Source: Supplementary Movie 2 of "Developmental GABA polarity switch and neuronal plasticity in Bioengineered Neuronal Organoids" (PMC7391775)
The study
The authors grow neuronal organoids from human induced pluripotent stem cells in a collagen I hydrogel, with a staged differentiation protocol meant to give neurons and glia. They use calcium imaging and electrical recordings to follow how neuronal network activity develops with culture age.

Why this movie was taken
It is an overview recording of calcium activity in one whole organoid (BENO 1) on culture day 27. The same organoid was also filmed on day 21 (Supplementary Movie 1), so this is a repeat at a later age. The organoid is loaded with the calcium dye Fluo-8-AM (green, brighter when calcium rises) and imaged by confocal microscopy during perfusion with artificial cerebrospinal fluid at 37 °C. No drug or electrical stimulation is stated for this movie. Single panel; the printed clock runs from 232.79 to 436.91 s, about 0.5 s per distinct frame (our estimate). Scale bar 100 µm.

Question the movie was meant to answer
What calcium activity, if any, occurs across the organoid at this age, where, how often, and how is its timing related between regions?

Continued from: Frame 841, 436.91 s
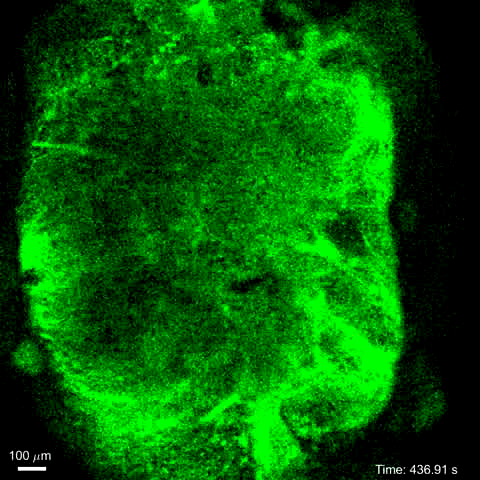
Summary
The organoid's neurons behaved as a mostly quiet network that occasionally fired together, plus one small group that fired alone. Firing probably opened voltage-gated calcium channels, which Fluo-8 reported, and recurrent synapses probably recruited neighbouring cells; gap junctions or depolarising GABA could contribute. In other human stem-cell networks, blocking GABA-A receptors did not stop synchrony, and the authors favour gap junctions for its earliest form (PMC5845705). The tissue rested from 232.79 s, began a shared rise at 255.64 s and surged at 256.12 s, across about 900 µm at the oval-gap end, in tissue joining the thick strand opposite, and in a curved band of deep interior between them. A second burst began at 303.26 s and was near its peak by 303.75 s in the same places. Signal around the oval gap halved in six to seven seconds after each; the margin and strand end recovered later, and more slowly after the first burst than the second, as if the first loaded more calcium. From 371.3 s a lobe outside the far flank fired twice, 16 s apart, together with fibres running from it, while the main tissue stayed quiet. No third shared burst followed by 436.91 s.

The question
Largely answered. The organoid is spontaneously active at day 27: two shared events began about 47.6 s apart by the clock, followed by about 134 s without another, so no regular rhythm is established. A one-frame drop at 291.6 s, too abrupt for calcium clearance, suggests an imaging change or unrecorded time, so the true interval may be longer. Both ends, the margin, a sheet outside the oval-gap end and the interior band took part; a patch between the oval and central gaps and the flank with the large gap rose little. The lobe did not join the bursts and fired independently at 371.3 and 387.3 s. Regions joined within about a second: the ends began together in the first burst, while the oval-gap end led the second by about half a second. Saturation and half-second sampling limit timing, sparse single-cell firing could be missed, and cell types and synaptic transmission are not tested.

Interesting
1. The lobe and its fibres form a separate active unit. At 371.8 and 387.8 s the lobe peaks as fibres about 500 µm long brighten past the large gap, and neither main end responds. Confidence that this is local calcium activity is high; that the fibres are the lobe's own axons is a guess. Faster imaging and stimulating the lobe would show direction and whether it can ever ignite the network.

2. The oval-gap end may ignite some bursts. At 303.26 s it reaches about two thirds of its peak, while the margin, interior band and strand end are at roughly a tenth to a quarter. At 255.64 s no such lead shows. Confidence is moderate for the second burst and low as a rule. Faster imaging with multi-site recording, then local silencing of that end, would test it.

3. The second burst clears faster at the margin and strand end: 12 s after the surge (267.79 s) the strand end kept about 60% of its excess, and less than two fifths at the same delay after the second. A smaller calcium load from incomplete recovery is one explanation, but clipping prevents a direct measure. Unsaturated imaging with cell-type-specific indicators, and bursts evoked at set intervals, would separate load from clearance.

